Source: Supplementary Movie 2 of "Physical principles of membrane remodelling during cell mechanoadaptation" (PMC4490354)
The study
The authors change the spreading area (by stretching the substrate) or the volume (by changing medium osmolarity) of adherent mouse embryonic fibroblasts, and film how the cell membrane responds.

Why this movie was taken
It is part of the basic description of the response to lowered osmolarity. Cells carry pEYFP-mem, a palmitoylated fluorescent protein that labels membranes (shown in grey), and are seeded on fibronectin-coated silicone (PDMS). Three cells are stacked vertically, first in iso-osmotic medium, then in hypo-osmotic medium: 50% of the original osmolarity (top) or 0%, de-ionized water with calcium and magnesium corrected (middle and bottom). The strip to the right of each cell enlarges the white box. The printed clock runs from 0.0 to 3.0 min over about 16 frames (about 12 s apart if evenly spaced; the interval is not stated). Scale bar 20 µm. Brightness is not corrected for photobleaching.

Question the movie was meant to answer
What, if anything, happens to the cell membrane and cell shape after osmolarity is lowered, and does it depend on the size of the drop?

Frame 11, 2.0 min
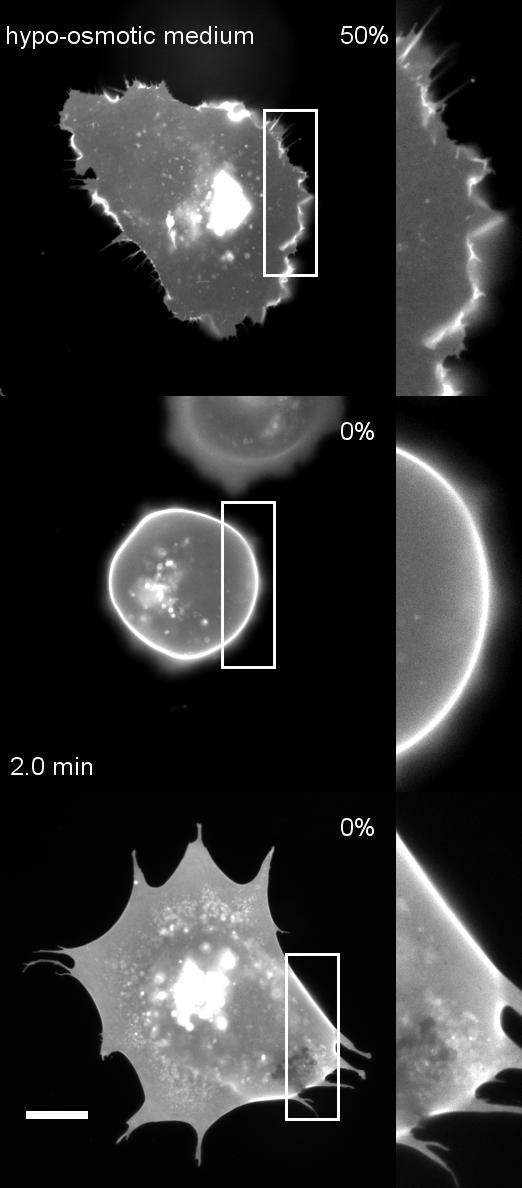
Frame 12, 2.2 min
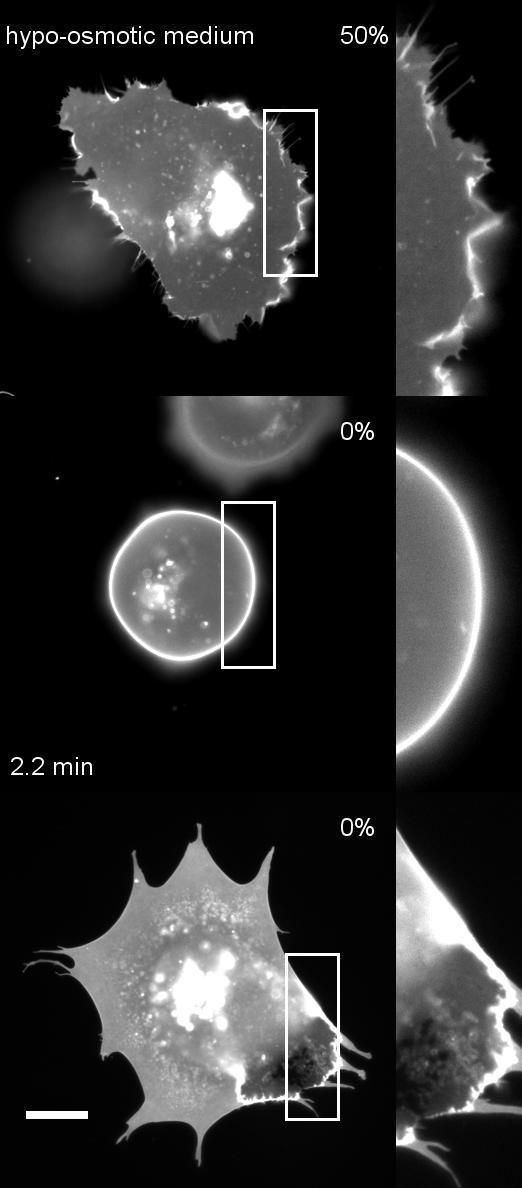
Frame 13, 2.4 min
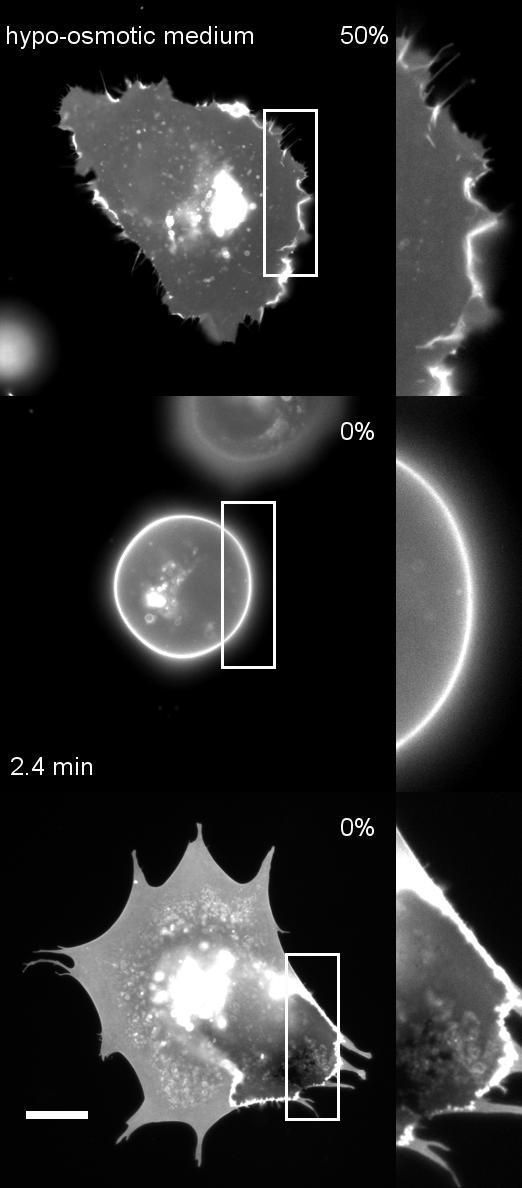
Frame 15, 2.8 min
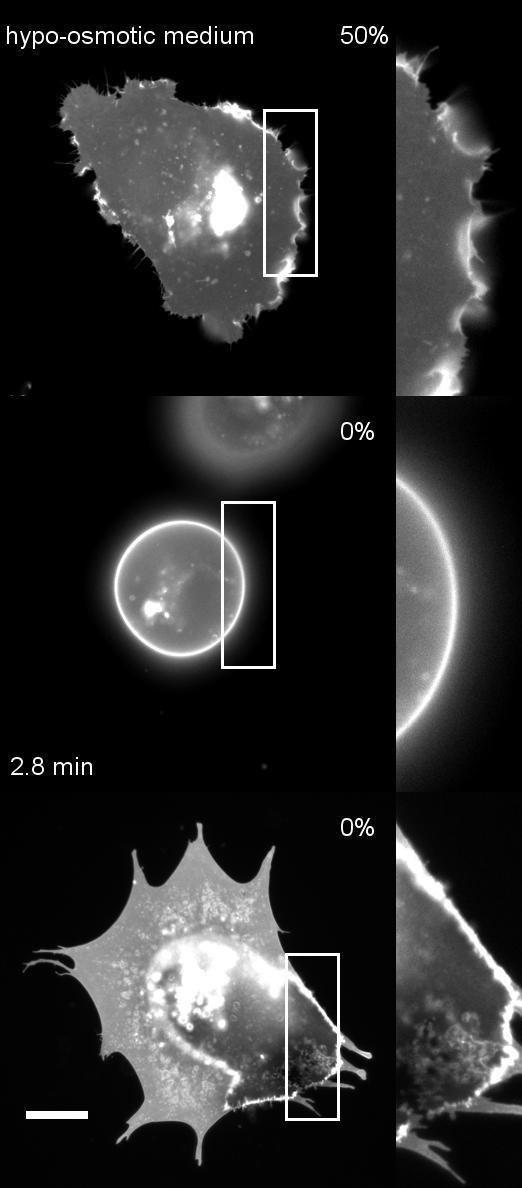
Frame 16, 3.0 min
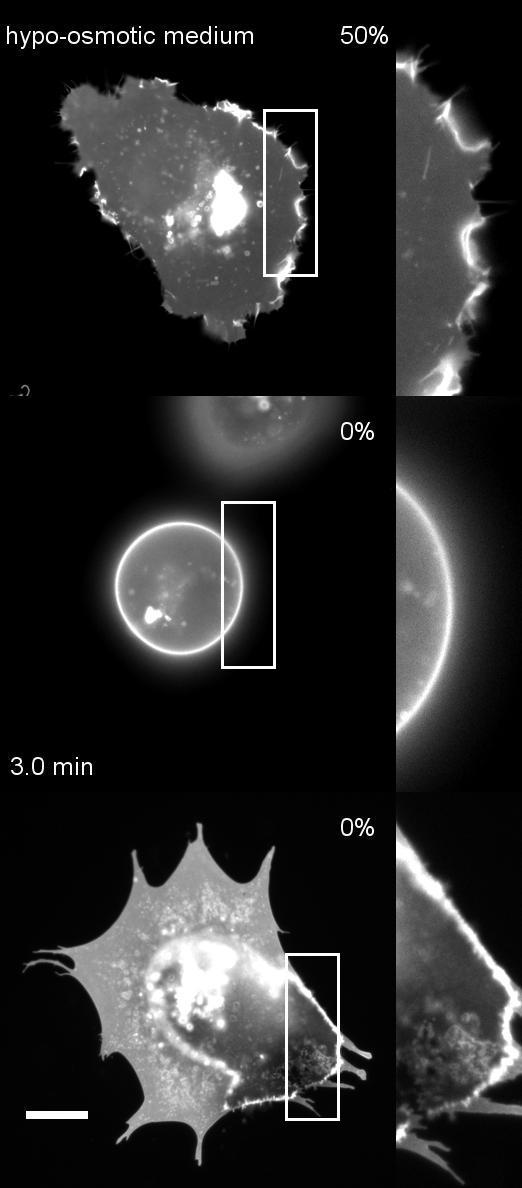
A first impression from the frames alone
The probable dorsal tear advances by stick-slip, with one corner pinned. Seen: a sharply bounded low-signal zone appears within one interval (frame 11 to 12). It advances toward the nucleus by frame 13, hardly moves to frame 14, jumps around the cluster by frame 15 and is nearly still at frame 16. The front is not radial: its angular corner near the lower cell edge stays in almost the same place throughout, while the front nearer the nucleus and cluster moves. Known: when the upper of two stacked lipid bilayers on a solid support ruptures, the opening can grow in avalanche-like steps, with pinning points between the layers shaping it. Inference: a fibroblast's dorsal membrane may fail in a similar way, with cortical, perinuclear or dorsal-ventral attachments acting as pins. That would make the spacing of attachments, rather than tension alone, decide how far a rupture spreads. A bleb or lifted sheet is not fully excluded.

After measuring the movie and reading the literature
One bursting cell's membrane draws back unevenly
In one fibroblast put into water, membrane signal is lost from one side in uneven steps and gathers in a bright rim, as if an upper sheet burst and drew back; the film cannot show whether it sticks on anchors or only stops where the swelling ended.

The tests that would decide the mechanism are missing: no z-stack, dye entry, cortex marker or fast film exists, and only one cell is seen rupturing.

In that cell, in de-ionized water, signal falls to 0.36-0.66 of its earlier level in four of five regions of the lower-right half, while a bright ragged rim forms. Total label is then flat, although it had been falling before and the rim saturates. A sheet drawing aside fits best. The authors call it lysis and print this cell in Fig. 1b.

The reader's rhythm is in the area: 360, 211, 50, 188 and 27 um2 per frame, in the same order at every threshold. Much speaks against reading it as stick-slip. The event begins by frame 9 as a spreading dark spot. The corner slides, about 2 um at its elbow and 6 um at its foot. Along rays the second jump is only 0.3-1.6 um; most of it lies around a saturated cluster. The untouched half of the cell also changes at frame 15, probably by a small focus shift. Part of the jump is real, since a new dark lobe and rim appear. Five frames about 12 s apart cannot separate sticking on anchors from smooth or two-stage retraction.

The shape has another possible organiser. Before the tear, the lower-right edges brighten and a fold appears where swollen part meets flat lamella. At frame 12, with the hole still confined to the right, a ratio map outlines a closed region around nucleus and cluster. I infer that a swollen dome burst and retracted toward its foot. The agreement is loose: the final rim is within 1 um of the outline in 3 of 12 sectors and 2.5-6.4 um inside it in nine; the fold lies within 2 um of the rim at 2 of 4 columns. The outline's depth does not exceed control fluctuations, only its radius is steadier, and deflation after rupture might have created it. I therefore hold this at slightly under even odds.

Stretch tears in Movie 1 are lobed patches without bright rims. No tear was seen in sampled frames of three other movies, none with a cell in water.

Adherent liposomes open on top and retract to the contact line, and pinned bilayers rupture in shaped patterns. This is one new cellular case of a known kind. Fast confocal stacks with membrane, ezrin and actin markers, begun before rupture, would test whether the foot predicts the rim.

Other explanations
Two separate questions.
Cause of the rhythm. Smooth or two-stage retraction seen through 12 s sampling, focus change and a saturated cluster, about 0.6: for; against, the 13-14 pause is threshold-independent. Stick-slip on discrete attachments, about 0.15: for, alternating area steps and a slow elbow; against, four increments after first opening, no marker, elbow and foot slide, last jump overlaps a focus change. Undecided otherwise.
Nature of the zone. Intact bleb or lifted sheet, about 0.1: for, swelling before f12 and the region at 0.95; against, strong loss elsewhere, ragged rim, authors' lysis call. Ventral tear or detachment as the main event, about 0.1: for, the mottled early patch is darker than the rest of the zone at f12 (47 against 76), so a second layer may be involved there; against, the front near the nucleus is out of focus, as if high above the substrate. Bleaching, drift or display scaling, below 0.03: shifts at most 0.15 px and the far left lamella steady at 111-120.

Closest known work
Nearest opened: PMC10043271 (passages read). Adherent liposomes rupture by a pore on the upper surface near the contact line; it expands until it equals the contact area and the bilayer retracts to the contact line, actomyosin setting the rate. Same: an upper sheet opens near an edge and retracts to a foot. Differs: liposomes, adhesion-driven, no corner or pause in the passages read. What is left as new: only that one spread fibroblast in water shows a similar pattern over part of its area, unevenly.
PMC5102442 (passages read): floral and fractal ruptures of the upper of two supported bilayers, with simulated pinned points as nucleation and shaping sites; it says it does not capture the dynamics. It cites the 2010 Nature Materials 'avalanche ruptures' paper, not opened. Same: the pinning idea. Differs: synthetic bilayers.
PMC5082891 (passages read): nystatin-swollen CHO cells form 'cell-vesicles' that rupture slowly and reseal, or collapse in under a second. Differs: no front tracked across a cell.
PMC11527205, PMC10657445 (NINJ1): search openings only, not opened.
PMC4490354 (source): reports the lysis.

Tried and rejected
Drift, bleaching and rescaling as cause of the zone: rejected. Threshold or reference frame as source of the pause: rejected. A very short 13-14 interval: not supported, since the intact half changes more there (3.12) than over 15-16 (2.24), but intervals cannot be verified. Front tracking through the cluster: unusable, saturated. Automatic dim-area test on s4 and s8: not a clean control; it reached 14% in the ATP-depleted cell, where viewing shows a brightness change and no tear, so only sampled viewing is used. Stretch tears as positive control are found by the same ratio method (222, 403, 1004 um2; ratio 0.43). Rim and fold coincidence as proof of a preset limit: weakened by the counts 3 of 12 and 2 of 4. A search for stepwise liposome rupture was refused at the limit.

